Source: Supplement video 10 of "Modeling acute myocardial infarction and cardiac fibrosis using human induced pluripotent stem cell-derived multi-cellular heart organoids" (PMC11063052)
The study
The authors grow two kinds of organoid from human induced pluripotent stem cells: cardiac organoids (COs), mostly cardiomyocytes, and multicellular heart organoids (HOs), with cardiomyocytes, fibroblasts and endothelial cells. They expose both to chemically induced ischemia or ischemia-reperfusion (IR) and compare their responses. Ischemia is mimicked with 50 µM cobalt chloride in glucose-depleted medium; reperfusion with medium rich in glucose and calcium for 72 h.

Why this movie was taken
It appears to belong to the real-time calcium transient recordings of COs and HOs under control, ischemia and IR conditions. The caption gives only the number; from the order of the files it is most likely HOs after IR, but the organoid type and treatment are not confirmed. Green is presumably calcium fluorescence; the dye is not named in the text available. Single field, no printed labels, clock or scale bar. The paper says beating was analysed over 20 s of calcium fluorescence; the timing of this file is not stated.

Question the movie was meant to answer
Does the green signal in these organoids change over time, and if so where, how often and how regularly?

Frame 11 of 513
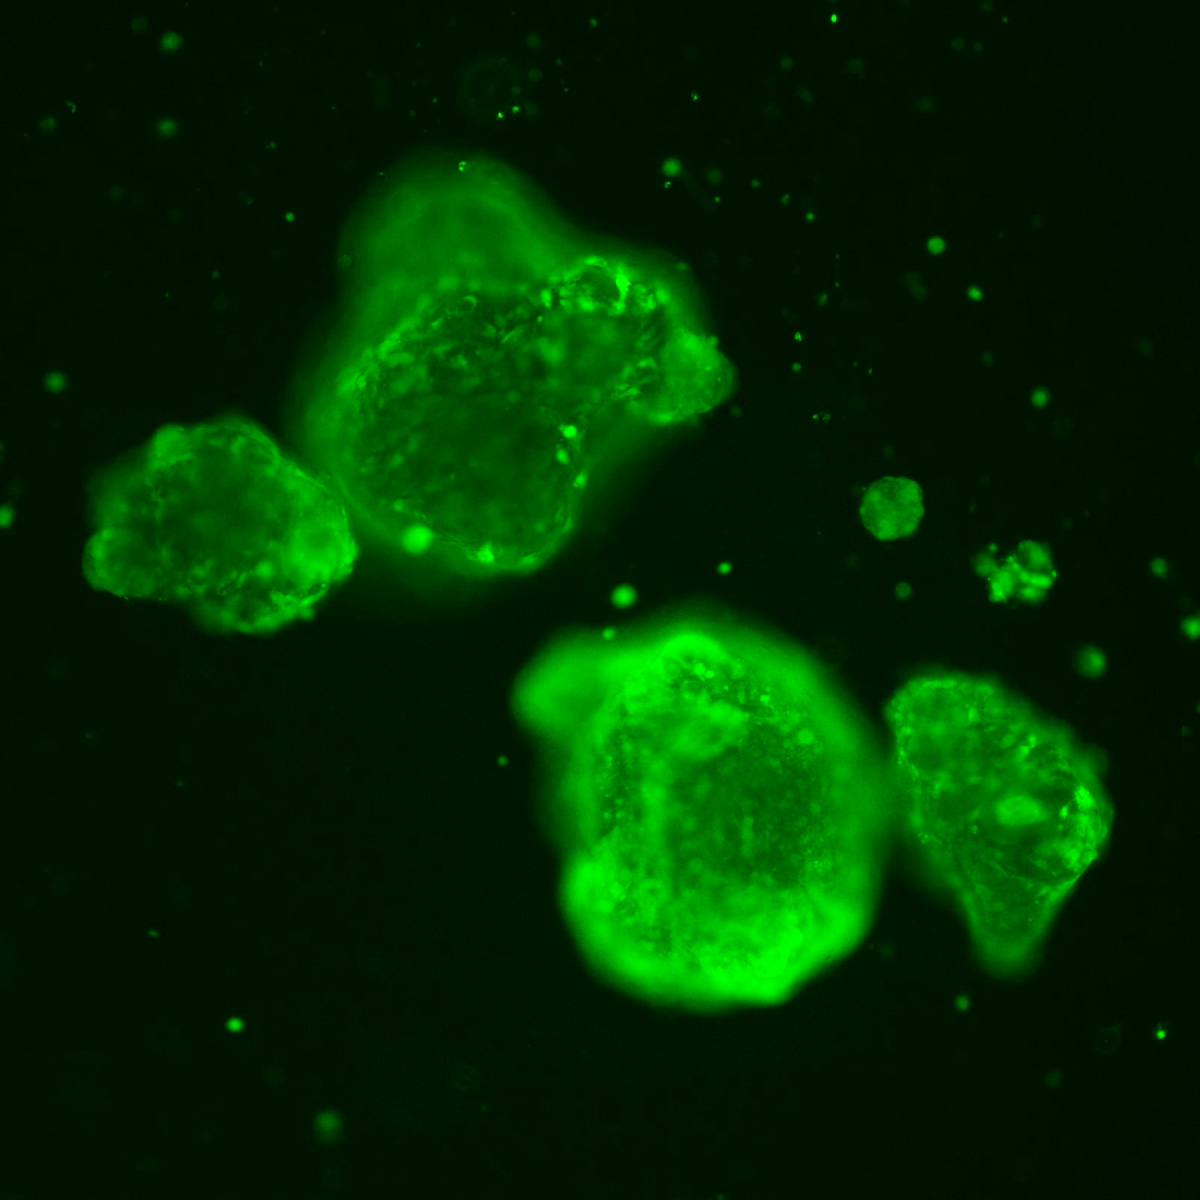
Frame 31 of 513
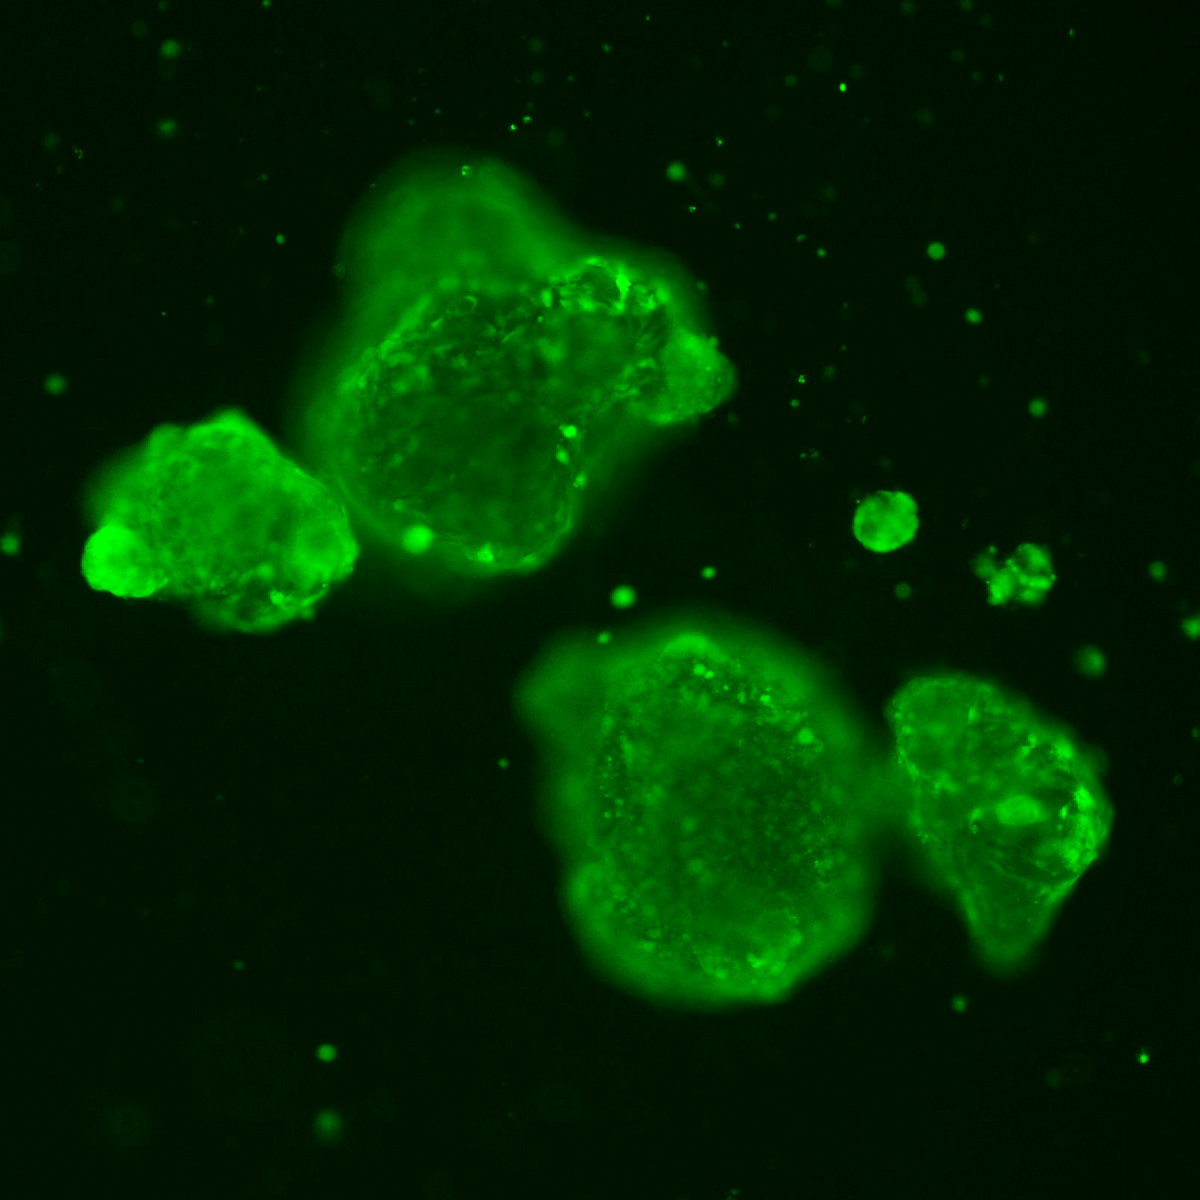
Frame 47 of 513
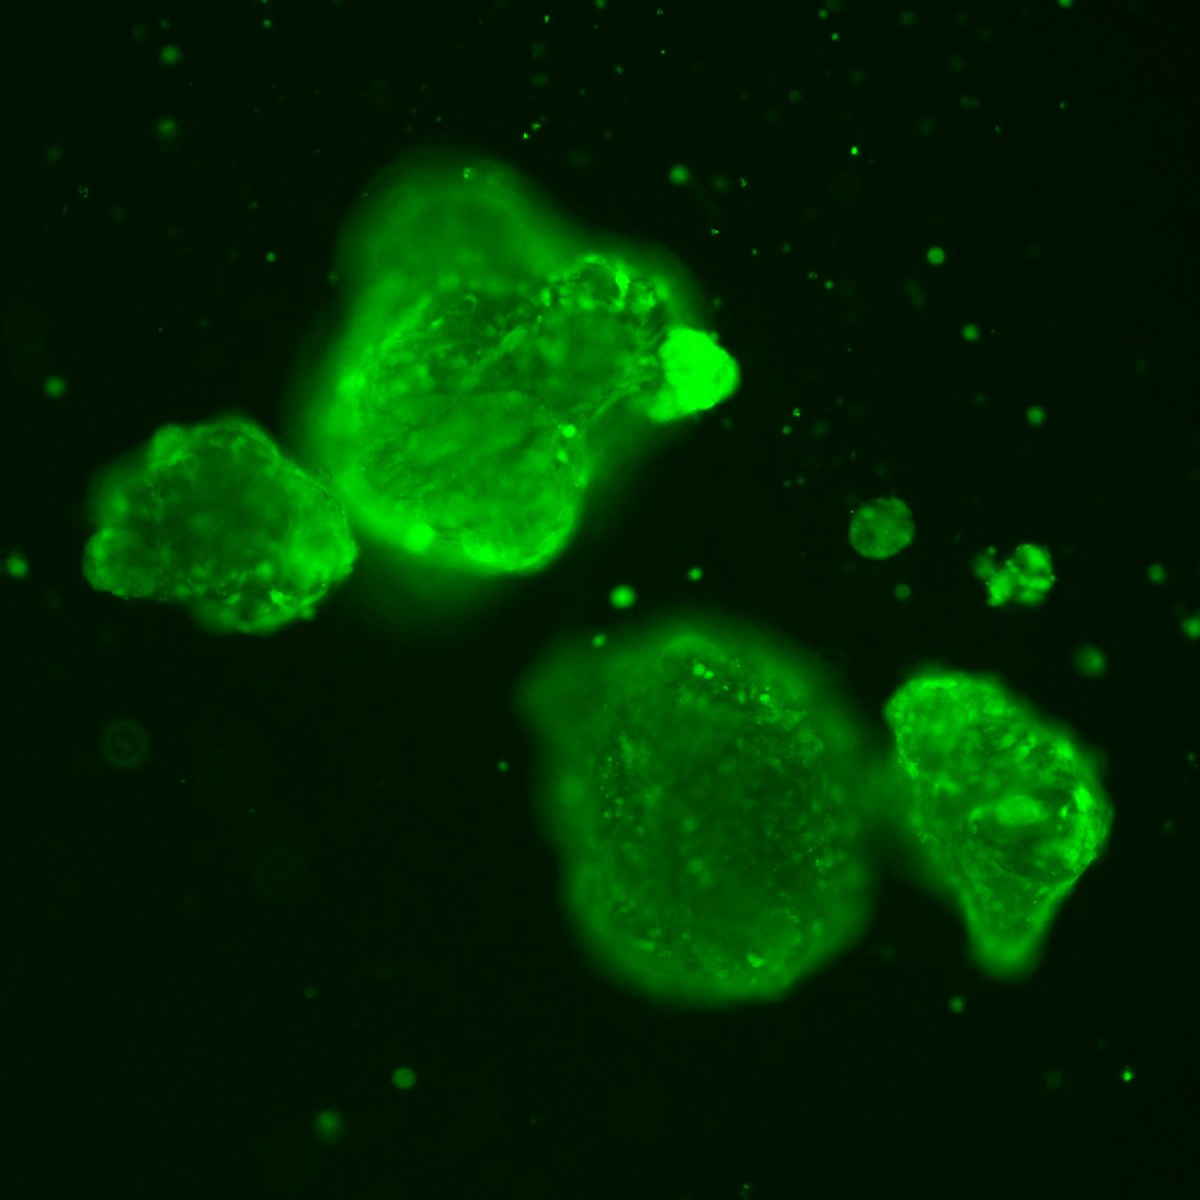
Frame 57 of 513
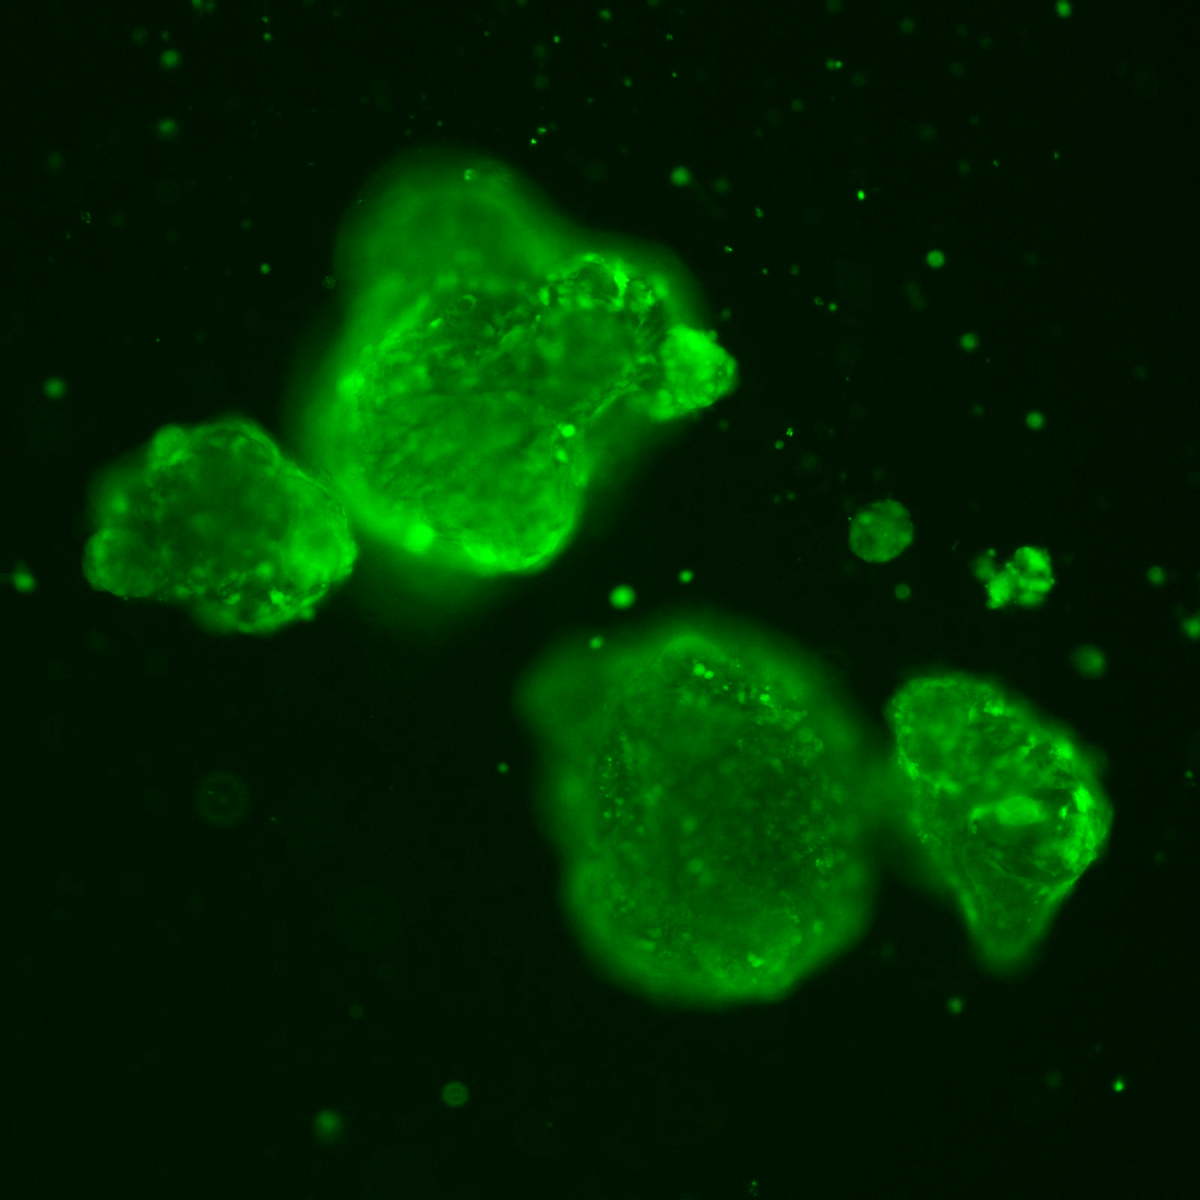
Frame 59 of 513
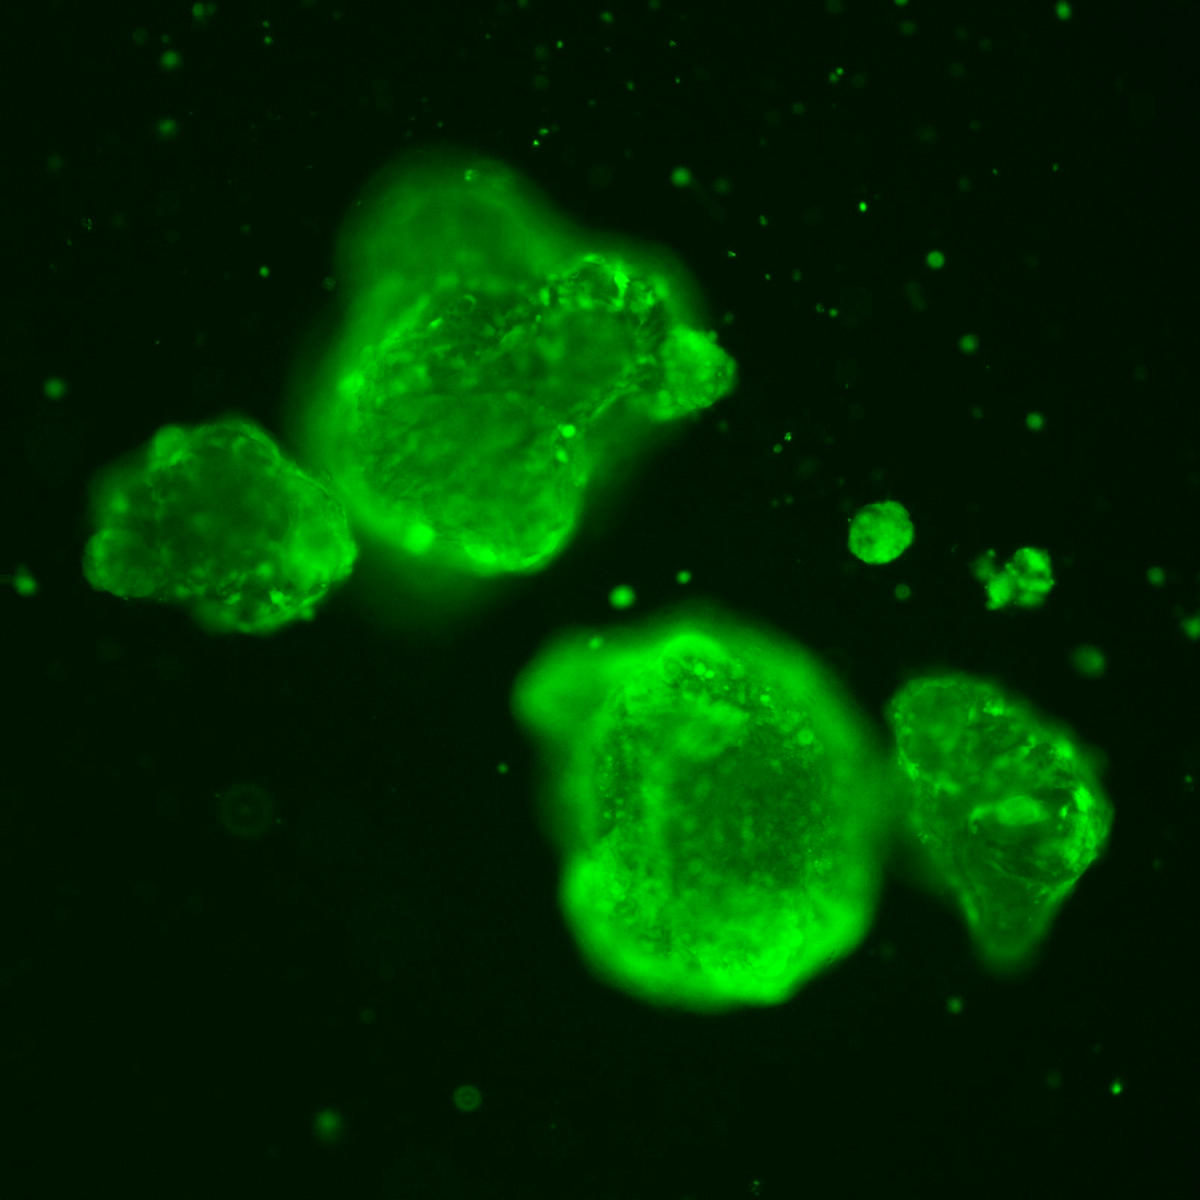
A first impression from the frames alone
Long-short cycles of one organoid may depend on when its neighbour fires, like modulated parasystole, with a passing 3:2 relation. Seen in frames: after two 50-frame cycles, the larger organoid runs about 66, 48, 65, 49, 63 and 53 frames. Its three long cycles (from 109, 223 and about 337) each contain a neighbour beat roughly 33-37 frames in (at 146, 259 and in the window 366-377). Cycles of 48-50 frames contain neighbour beats only early (about 8-26 frames in) or at the very end. From 109 to about 337, two of its cycles take about as long as three of the neighbour's, and the two nearly coincide at 109, 223 and about 333-337. Counter-evidence: the 400-453 cycle contains a neighbour beat about 32-40 frames in yet lasts only 53, and the last cycle is already at least 58 frames with a neighbour beat about 24 in. Established: subthreshold current can delay or advance a pacemaker depending on phase (modulated parasystole). Inference: the contact may pass too little current to trigger a beat but enough to shift the next one. Repeated images cannot easily create the alternation, because the neighbour stays regular over the same frames.

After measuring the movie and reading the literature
One heart organoid alternates long and short beats
One of four heart organoids followed in this film settles into a long-short-long-short beat for its last seven timed intervals, but too few beats were filmed to show whether the neighbour beside it, or something inside it, causes the pattern.

The cause of this rhythm is untested: the movie contains no separation, coupling block or pacing, and only nine cycles. What is seen is narrower. In one of the four organoids followed, 7 of 7 complete intervals from cycle 2 onward alternate short and long: 50.5, 66, 48, 64.5, 49, 63 and 52 frames. The last cycle exceeds 62. Cycles 1 and 2 are equal. The neighbour stays at about 36.6 frames, and the left and upper organoids are steady too.

Two-thirds of the frames are repeats, and beat 7 falls inside the longest hold. Its bracket alone would allow nearly equal cycles 6 and 7, but label times and a template fit both place it at 334-337, which preserves the alternation. The lag-1 test gives p = 0.007, or 0.036 with the unfinished cycle entered as 66. Both are post hoc.

The neighbour explanation is neither shown nor excluded. All 3 completed long cycles hold a neighbour beat 31-37 frames in, and neighbour phase fits the complete cycles with R2 0.71. But same-period trains at random offset do as well 9% of the time and independent trains 27%, because two clocks near 3:2 produce such a relation for free. Cycles 1 and 9 meet the neighbour at nearly the same phase yet last 50 and more than 62 frames. The 3:2 coincidence slips by about 12 frames while the alternation keeps its own period of about 114.

I lean to an internal period-2 rhythm, at about even odds. Against this, predicting each cycle from the previous one is no better than neighbour phase (error 6.0 against 3.6 with cycle 9, 6.0 against 5.9 without). The much better fit of alternation position uses labels chosen after seeing the data. No alternating initiation site could be resolved, and decay times do not alternate consistently.

None of four other movies shows a sustained alternation, though only two were a fair test and none is a second HO IR recording. Supplementary Fig. S10 identifies this field as HOs, IR. Figs 6 and 7 and S13 give averages or other traces and no alternation or interaction. The nearest paper opened, PMC12900431, already shows phase resetting and entrainment of hiPSC spheroids by an attached spheroid; PMC8313529 shows mechanical synchronisation of pairs. What remains new is one short, uncontrolled example. A recording of several minutes with true timestamps, then separation of the pair, would decide it.

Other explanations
1. Modulation by the touching neighbour (modulated parasystole), about 25%.
For: all 3 completed long cycles hold a neighbour beat 31-37 frames in; 3 of 3 later short cycles have one at 4-10 frames, and 2 of those another at 40-44. R2 of cycle length on neighbour phase is 0.71 for 8 cycles (left organoid 0.05). Leave-one-out error equals or beats the previous-interval model. The outlines abut with a blurred bridge, which does not prove tissue contact.
Against: p = 0.07 shuffled, 0.09 same-period train at random offset, 0.27 independent trains; null median 0.46. With cycle 9 as 66, R2 is 0.56 and p is 0.10, 0.19 and 0.26. Cycles 1 and 9 conflict. The neighbour's own intervals do not clearly follow the large organoid's phase. Isolated neighbour beats leave no calcium step in the large organoid, but a subthreshold current need not.

2. Independent clocks plus chance irregularity in a bleaching preparation, about 17%.
For: 8 intervals, statistic chosen after the fact, p = 0.036 once cycle 9 is included, 1-in-35 ordering. Against: p = 0.007 for the complete intervals.

3. Repeated-frame or timing artefact, about 5%.
For: two-thirds of frames are repeats and beat 7 falls in the longest hold, so cycles 6 and 7 depend on how it is placed. Against: label times and retimed template agree, and the other three organoids stay regular over the same frames.

4. Optical cross-talk, below 1%: neighbour beats change the large trace by no more than its ordinary drift, against transients of about 60.

5. Mechanical coupling through contact or fluid, a few per cent, not separable from rival 1; known for compressed spheroid pairs (PMC8313529).

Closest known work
Nearest, PMC12900431 (opened, passages read): hiPSC-CM spheroids coupled to optogenetic HEK spheroids. It measures the phase response curve and N:M entrainment and applies modulated parasystole to patient ECGs. Same: beat timing of a spheroid shifts with the phase of input from an attached spheroid. Differs: stimuli are imposed, phase is controlled, many cycles.

PMC8313529 (opened, passages read): pairs of hiPSC-CM/fibroblast spheroids beat independently without direct contact (0.86 and 1.54 Hz) and synchronise, regularly or irregularly, under shared compression. Same: paired spheroids with different rates. Differs: mechanical coupling; no strict alternation in the passages read.

PMC8178324 and PMC5684290 (not opened, search openings only): synchronisation of beating intervals in cardiomyocyte clusters and networks.

Left as new: only one example of a spontaneous long-short rhythm in a single IR-treated heart organoid beside a steady neighbour. Period-2 cardiac rhythms and alternans are long established (general knowledge).

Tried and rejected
Particle and fragment tracking as an independent clock was too noisy, or yielded a single usable track; background change supports the retiming only weakly. First-rise maps could not resolve a changing initiation site. Left organoid as driver: no relation (R2 0.05); upper organoid compared by eye only, no consistent phase. Predicting each interval from the previous one did not beat neighbour phase, so it gives no support to the internal reading. Strict 3:2 locking rejected: the lag slips 12 frames. Automatic interval lists from late Video 8 and from Video 12 were discarded because of holds and undersampling.

